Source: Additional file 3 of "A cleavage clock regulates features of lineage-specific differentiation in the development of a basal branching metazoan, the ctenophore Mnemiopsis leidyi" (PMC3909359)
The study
The authors block cytokinesis in embryos of the comb jelly Mnemiopsis leidyi with cytochalasin B, an inhibitor of actin polymerization that does not directly block nuclear division, at chosen early cleavage stages. They then ask what the arrested blastomeres can still do. Normal embryos form comb plates, paddles of motile compound cilia, by about 9 h after fertilization; light-emitting photocytes are the other cell type studied.

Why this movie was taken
It is a live record of one cytochalasin B-treated embryo, to examine its cells for visible signs of differentiation. It is a single-panel DIC (transmitted light) view, with no fluorescent marker, colour or label; grey relief shows cell shape and surface. Such live recordings were made at five to ten images per second; the exact rate here, the embryo's age, the stage at which it was arrested and the scale are not stated. The file has 30 frames.

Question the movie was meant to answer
Do any cells of a cleavage-arrested embryo show visible differentiated structures or movement, and if so, which cells and what kind of movement?

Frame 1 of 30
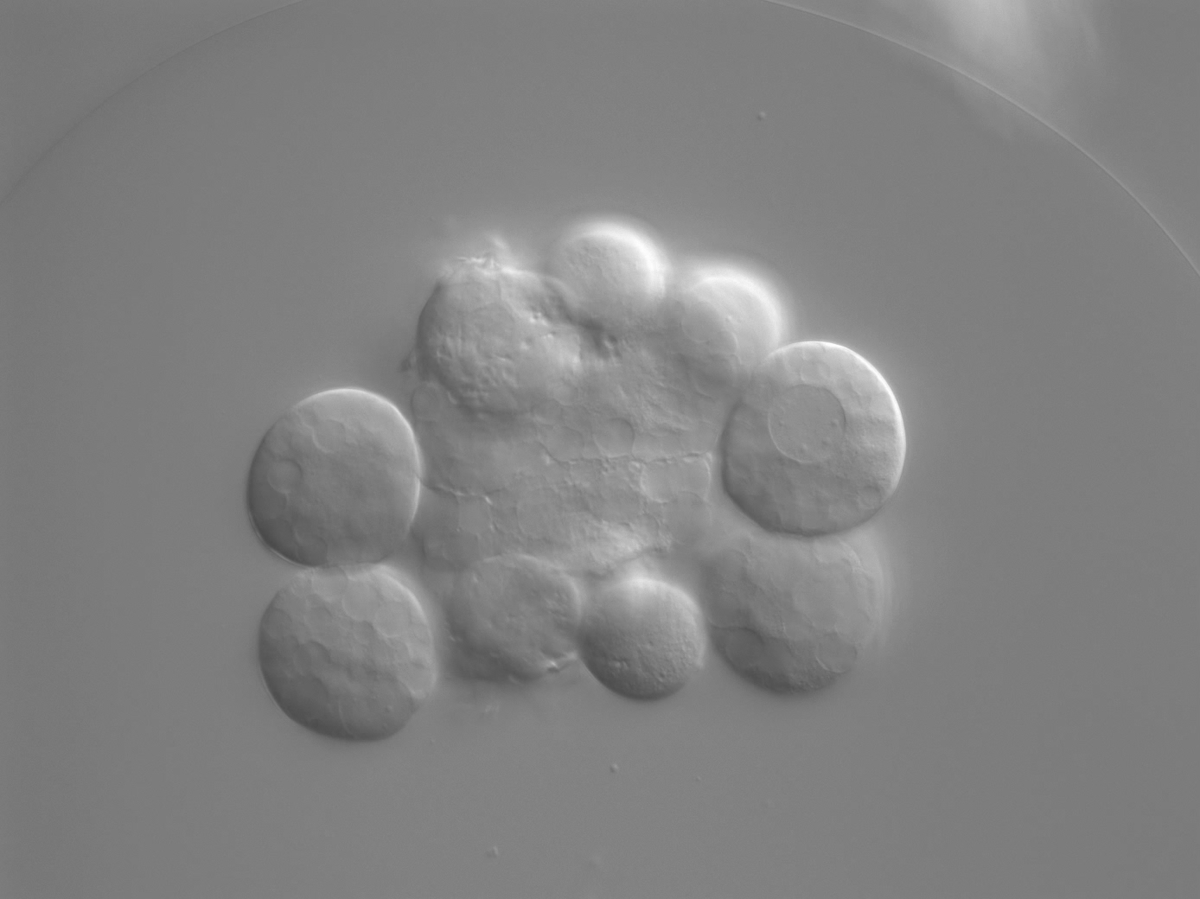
This Mnemiopsis embryo has stopped dividing its cytoplasm, leaving about nine or ten rounded blastomeres around a flatter, crowded centre, all inside what is probably the egg envelope, seen as a wide arc. Ctenophore eggs have a thin cortical cytoplasm around a yolky interior, and early cleavages normally parcel these out to cells with distinct fates. In normal embryos, descendants of particular micromeres, chiefly the e1 lineage, build comb plates, in which thousands of cilia are bundled into paddles that beat together.

Cytochalasin B disables the actin contractile ring, while spindles and ciliary axonemes, being made of microtubules, are not its direct target. Nuclei may therefore keep cycling and a developmental program may run on without new cells. The test is whether an arrested blastomere can still build a working ciliary apparatus.

The blastomeres already differ. Several large ones are smooth-edged and packed with rounded compartments, probably yolk; one contains a large clear sphere, perhaps a vacuole. By contrast, one cell at the cluster's edge has a rough, ridged surface with a fine fringe projecting beyond it, and a cell on the opposite side carries a small tuft-like structure at its margin. These are candidate cilia, but surface debris or blebbing could look similar, and only motion can show whether they beat.

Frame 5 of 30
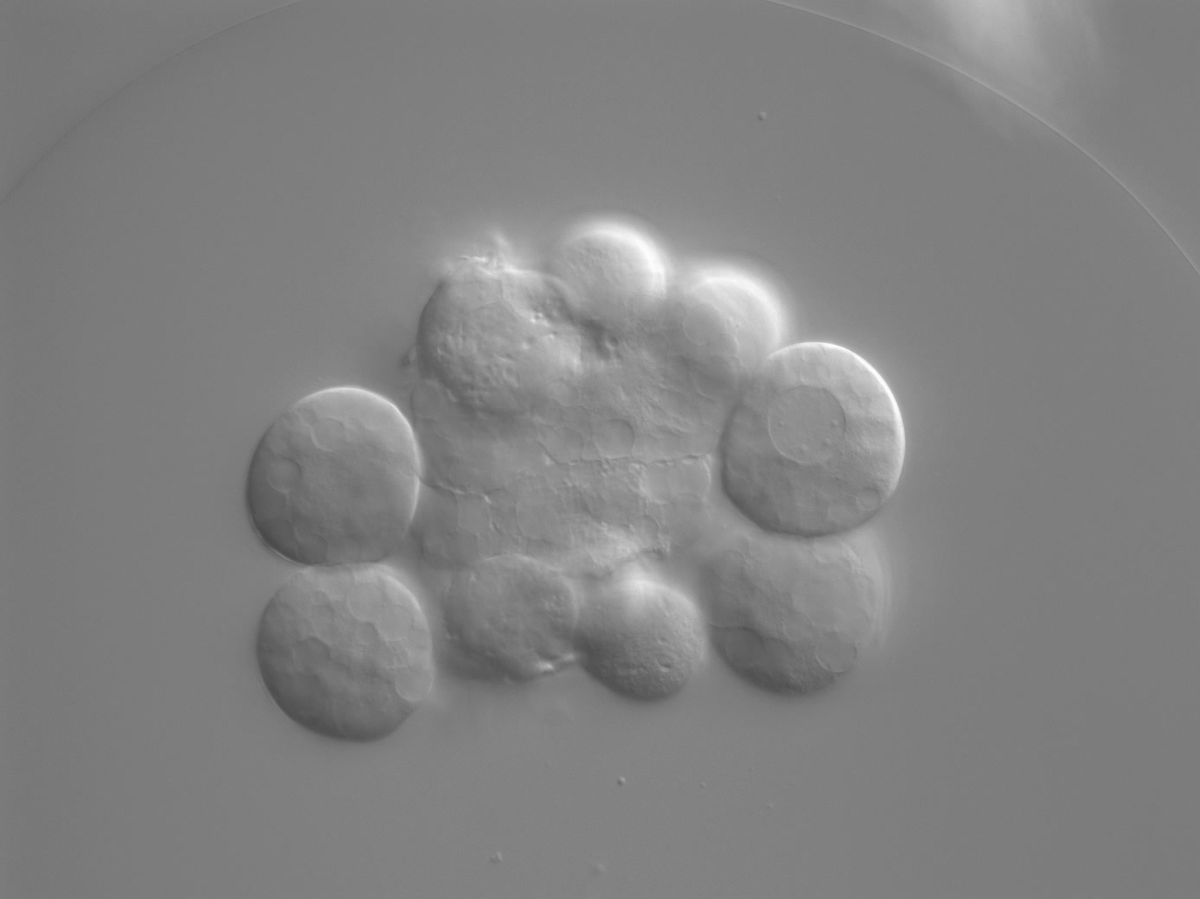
Both candidate cells are already moving their cilia. The marginal tuft changes shape and angle from one frame to the next, and faint streaks reach into the fluid from farther along the same margin, most clearly in frame 4, then blur. The rough cell's fringe has a projection that is upright in frame 1, laid over toward its round neighbour in frames 2 and 3, curved in frame 4 and upright again in frame 5. Return to an earlier posture fits a ciliary stroke better than blebbing or debris, and dynein-driven bending of microtubule axonemes is not a direct target of cytochalasin B.

The two cells flanking the tufted cell are turning. The smooth round neighbour's surface granules travel about an eighth of its diameter while its outline barely moves, and the large yolky cell on the other flank rotates about 5 degrees in the opposite sense. On both, the side facing the tufted cell moves outward, as if cilia between them were sweeping both surfaces or the fluid beside them. Particles on this side of the embryo drift while one near the opposite side stays put.

At five to ten images per second, the frames may undersample the beat, so frequency and stroke direction cannot be read. The large yolky blastomeres show no cilia.

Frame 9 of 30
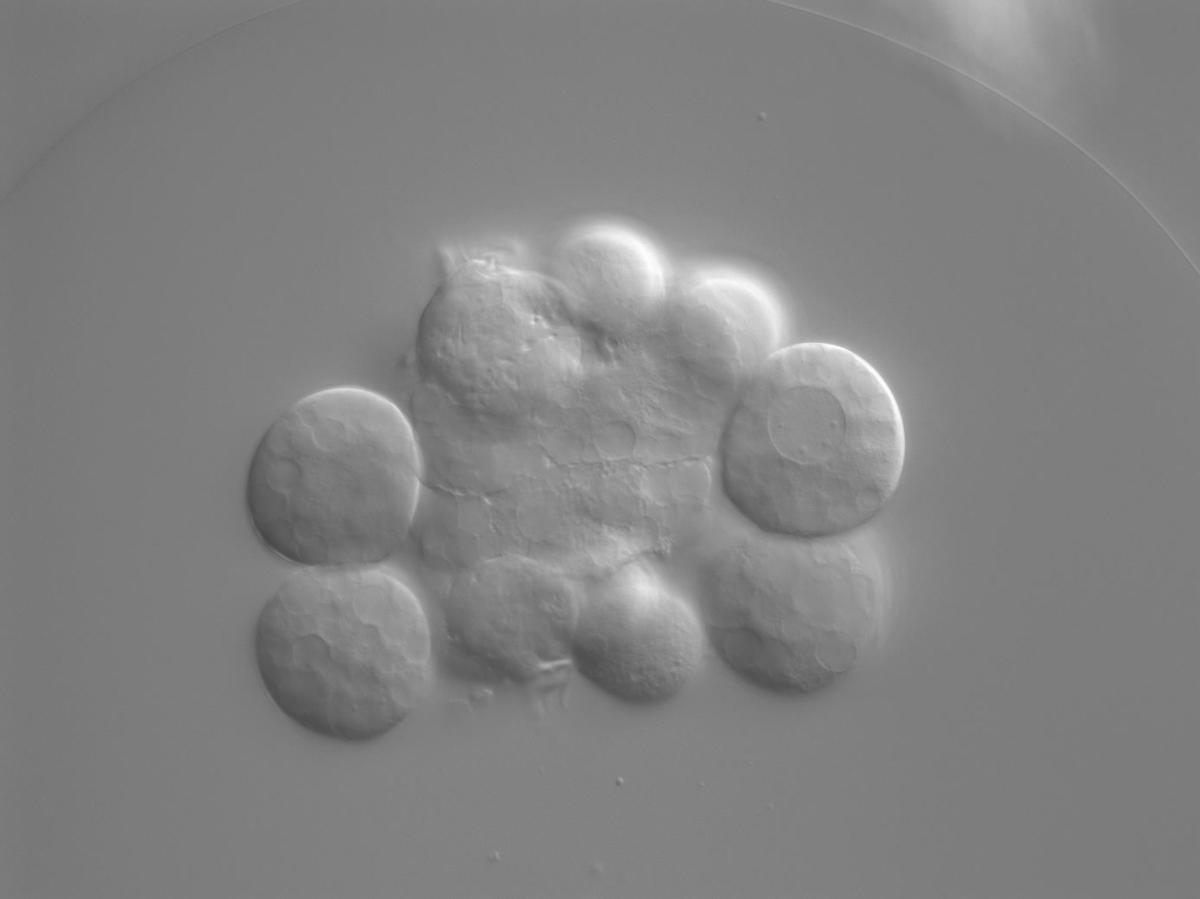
The rough-surfaced cell carries ciliary projections at more than one place along its fringe. They stand up near the neighbouring round cell in frame 5, then reach out from the other end of the fringe by frame 7, and form a distinct flap there in frame 9 with a fine strand beside it, while the cell body stays still. At least two blastomeres, on opposite sides of the embryo, therefore bear motile cilia.

The other ciliated cell now shows its structure better. Its tuft lies along the margin in frame 5, hooks outward in frame 6, and in frame 9 splays into several curved, roughly parallel strands, with a smaller projection farther along the same margin. Strands this thick are probably bundled cilia, as in a comb plate, though not an orderly one.

Its two flanking cells keep turning in opposite senses: the yolky one rotates about another 5 degrees, and the round neighbour's granules continue to pass across its face. A steady turn in one direction fits continued ciliary drag better than a focus change.

The large yolky cells still bear no visible cilia, so ciliation appears restricted to particular cells, probably reflecting inherited fate.

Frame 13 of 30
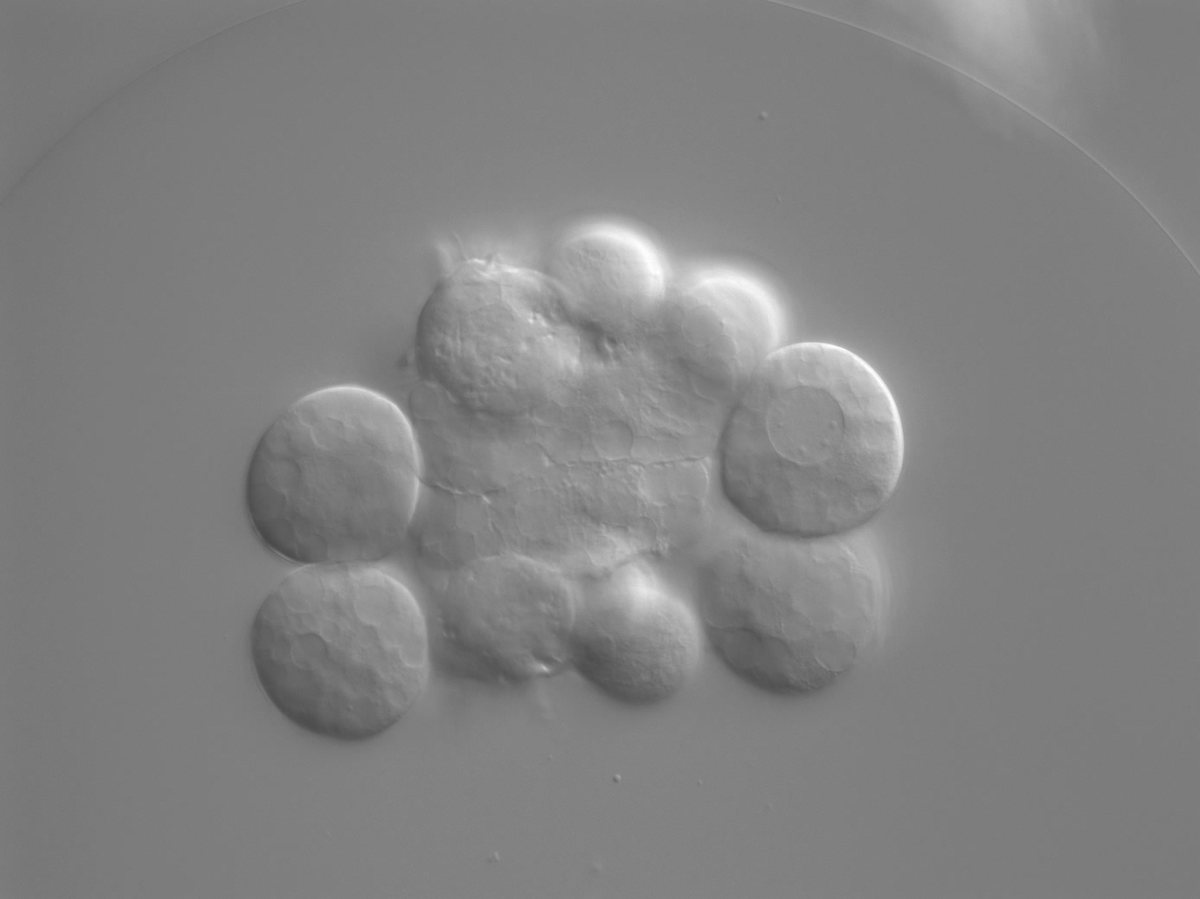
Both ciliated blastomeres keep beating, and their cilia again return to earlier positions, as expected of a repeating stroke rather than blebs or drifting debris. On the rough cell, the flap at the far end of the fringe persists through frame 10, gives way to an upright tuft nearer the round neighbour in frame 11, flattens in frame 12 and is back in frame 13 with a fine spike beside it. Several ciliary bundles probably take turns being raised.

On the opposite cell, the splayed strands fold into a compact bundle against the margin by frame 11, hook outward in frame 12 and fold in again. That folded posture meets two different postures of the rough cell, hinting that the cells beat independently, though undersampling prevents a firm reading.

The two cells flanking this ciliated cell go on turning in opposite senses, the yolky one by about 3 degrees over these frames, more slowly than before. Yolky cells elsewhere in the cluster show no measurable turning, so the motion is local, as it would be if these cilia drive it. Free particles nearby barely travel, so any net flow farther out is weak. The yolky blastomeres still show no cilia.

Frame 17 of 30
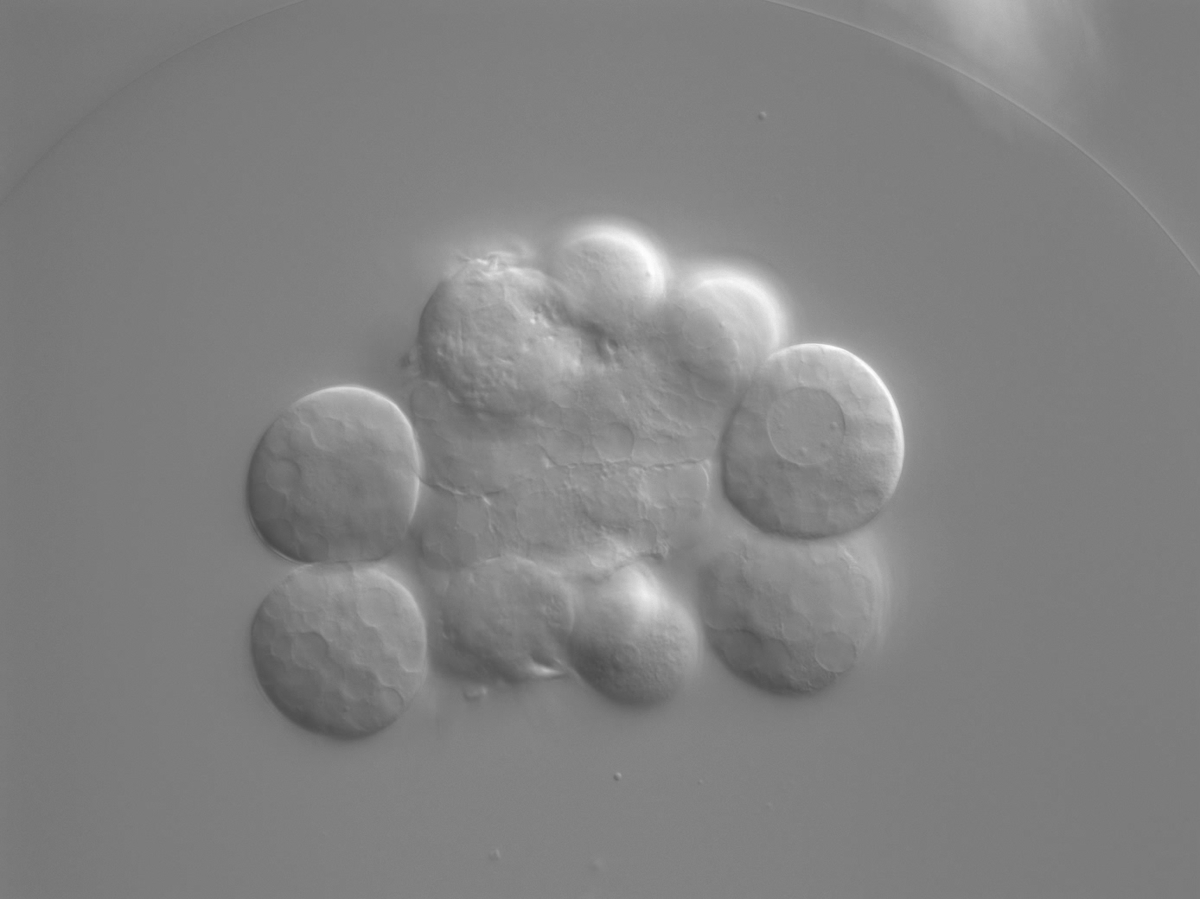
The rough cell is actively bending its cilia along their length, the clearest sign yet of working axonemes. An upright tuft near the round neighbour is short in frame 14, taller in frame 15 and an S-shaped strand in frame 16, while the flap at the other end of the fringe is also raised. By frame 17 both are down and the strands lie low across the surface. This corrects my suggestion that the bundles take turns: they can be up together, so one cell probably carries at least two ciliary bundles that are only loosely coordinated. An S-bend fits dynein sliding microtubules at different levels along the shaft; a passively dragged thread is less likely, since the cell body hardly moves.

The opposite cell extends its bundle along the margin in frame 15, retracts it to a compact form in frame 16 and extends it again in frame 17, when the smaller projection farther along also reappears. The two cells beside it keep rolling in opposite senses, the yolky one by about another 3 degrees. The yolky blastomeres remain without visible cilia.

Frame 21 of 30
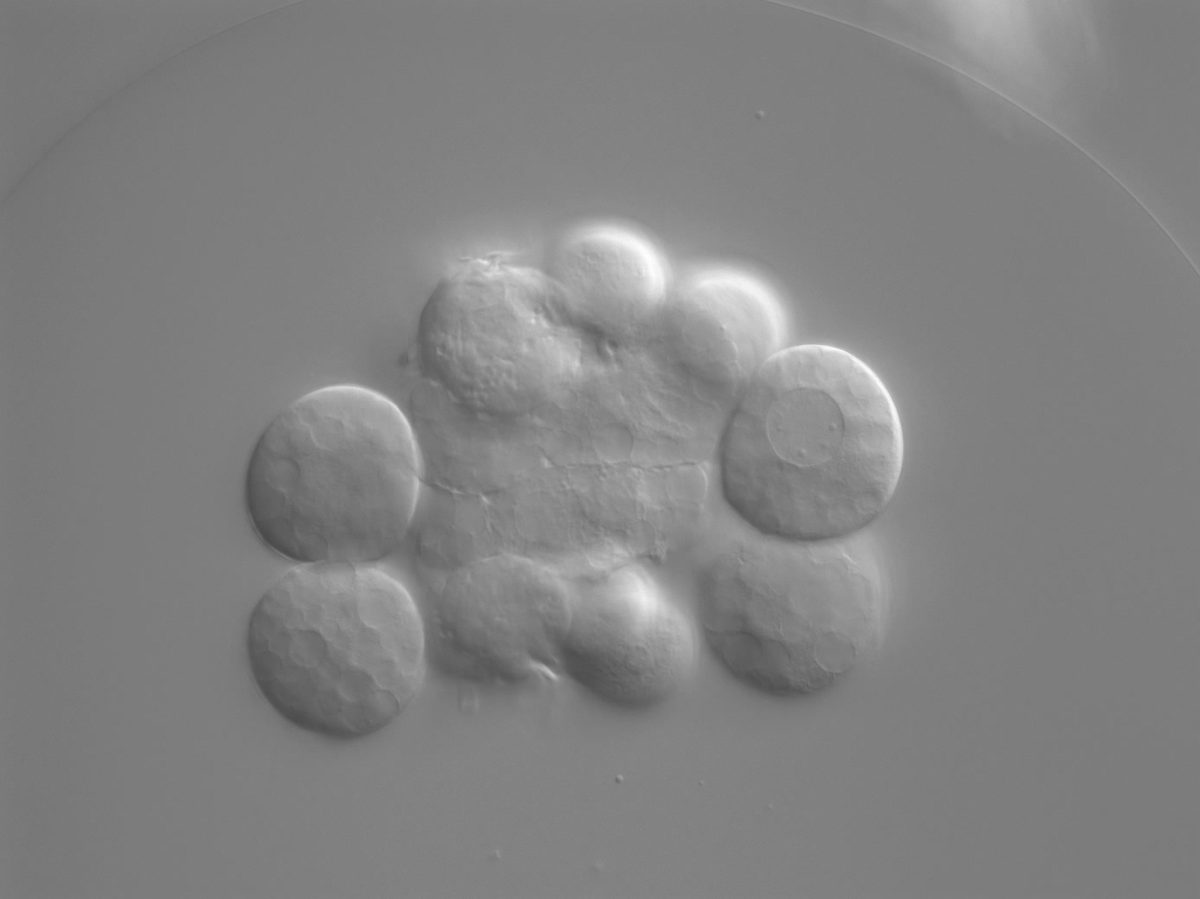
The cell first seen with a tuft is working at least two motile bundles, so the smaller projection farther along its margin, which I had left uninterpreted, is probably a second ciliary bundle, perhaps a pair. The main bundle lies along the margin toward the round neighbour in frame 17, is short and angled in frame 18, arches outward as a smooth hook in frame 19, splays away from the cell in frame 20 and is a shorter, outward-angled tuft in frame 21. The smaller one appears as two low, adjacent arcs in frames 19 and 20, then as faint, nearly parallel strands in frame 21.

The main bundle's strands mostly bend as one, which suggests they are held together; in normal comb plates the swimming cilia are mechanically fused (PMC10272528). The separate bundles probably reflect ciliary assembly proceeding without the cell divisions and tissue order that align a plate.

The rough cell raises its far flap in frame 18. In frame 19 the flap is down and a separate fine strand stands upright with a hooked tip, so this cell has a third independently moving element, perhaps a single cilium or a thin bundle. All are low in frames 20 and 21. The yolky cell beside the tufted cell turns about 3 degrees more and the round neighbour keeps rolling the other way; nearby particles hardly travel.

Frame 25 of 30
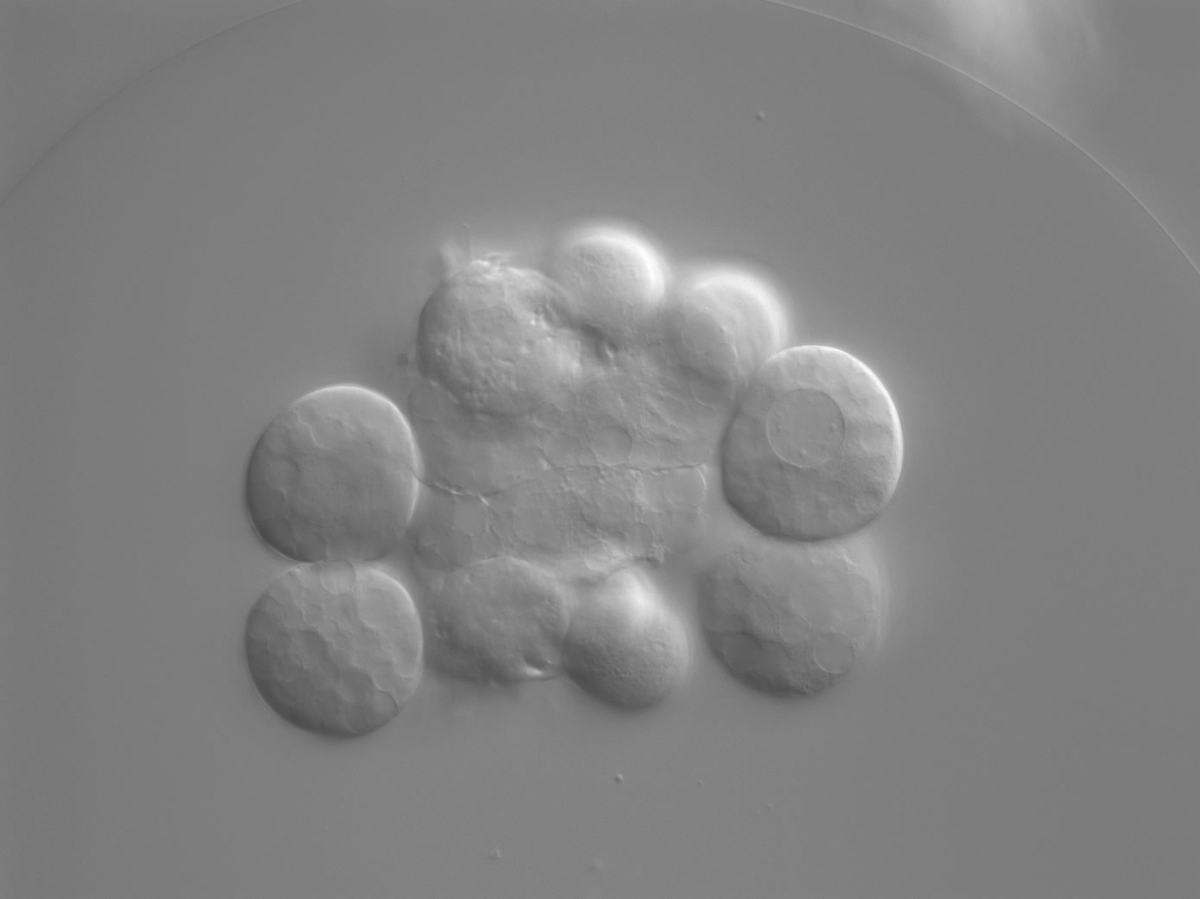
The two ciliated blastomeres show no fixed phase relation in their beating. The rough cell, its strands low in frame 21, has its far flap raised in frames 22, 24 and 25, and a fine strand stands upright beside it throughout frames 22 to 25. Over the same frames the opposite cell's main bundle goes from flat at its base with strands splayed outward in frame 22, to angled outward in frame 24, to tightly bent against the cell in frame 25. It had nearly the same angled posture in frame 21, when the rough cell's strands were down. Both cells are caught in the same exposures, so undersampling does not create this mismatch, although one posture may occur in both the power and return strokes. Each cell probably paces its own axonemes. In normal animals, excitation started by balancer cilia travels along ciliated grooves to the comb plates (PMC12912722); a cluster of so few cells probably lacks that pathway.

The rough cell's flap may be pausing upright, or the camera may be catching similar phases of repeated strokes. The opposite cell's smaller bundle spreads in frame 22, then fades.

The yolky cell beside it has almost stopped turning, after about 20 degrees since the first frame, while the round neighbour still rolls. Ciliary drag on the yolky cell has therefore probably weakened, or its contacts now resist. No cilia are visible on the yolky cells.

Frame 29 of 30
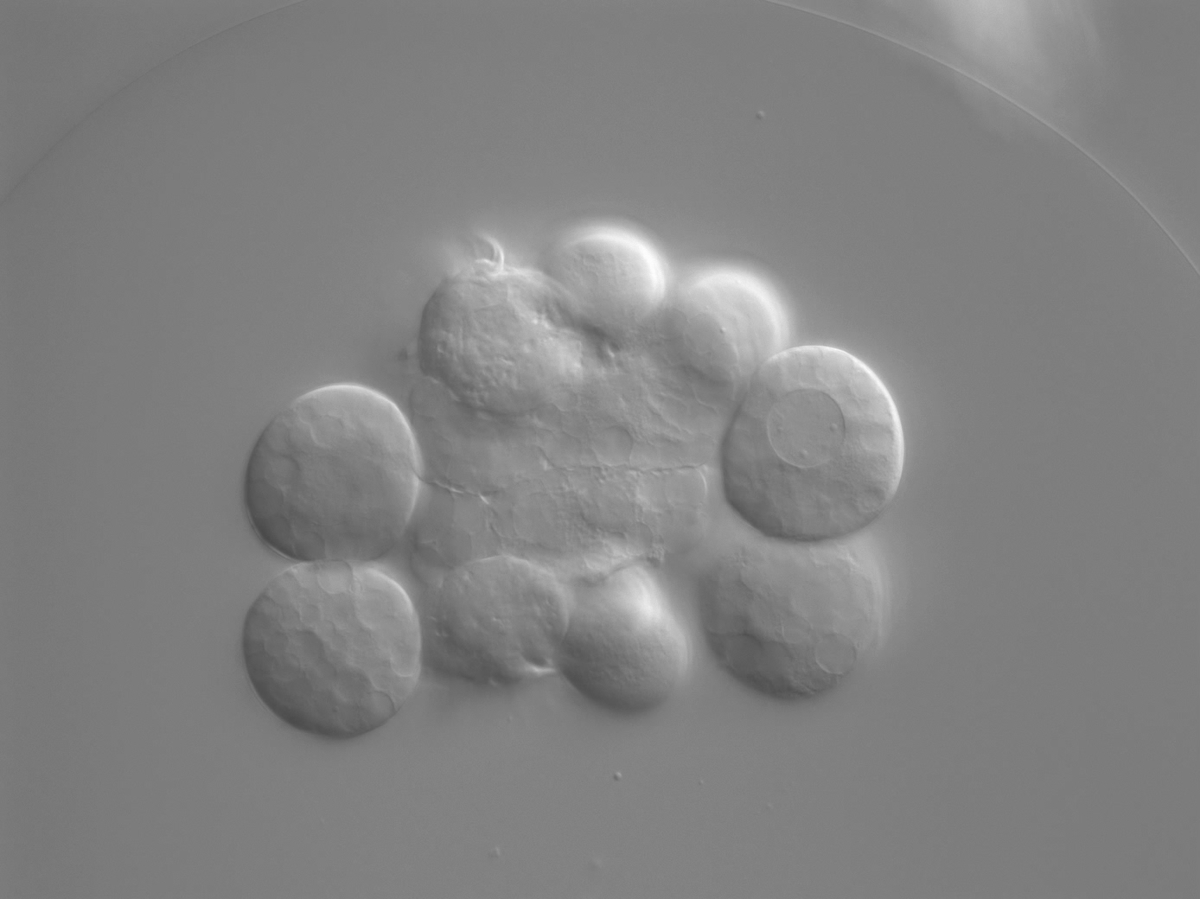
The rough cell is driving its bundles through repeated strokes, which weakens my idea that its far flap pauses upright: the flap is up in frame 25, flat in frame 26, raised again in frames 27 and 28, and down in frame 29. Meanwhile a second bundle nearer the round neighbour rises in frame 27, stands as a thin strand in frame 28 and curls into a smooth hook in frame 29 just as the flap drops. Two bundles on one blastomere therefore keep different phases, probably because they are not tightly coupled mechanically.

The opposite cell's main bundle shortens into an angled stub in frame 26, then lies along the margin toward its neighbour through frame 29, while its smaller bundle shows in frames 26 and 28. The round neighbour still rolls, but the yolky cell on the other flank no longer turns, although the bundle nearest it keeps moving. Beating alone therefore does not guarantee its rotation; contact or distance probably matters too.

Ciliary differentiation thus appears without normal cleavage, visibly in two blastomeres; the yolky cells show none. Transmitted light cannot reveal whether any cell became a photocyte.

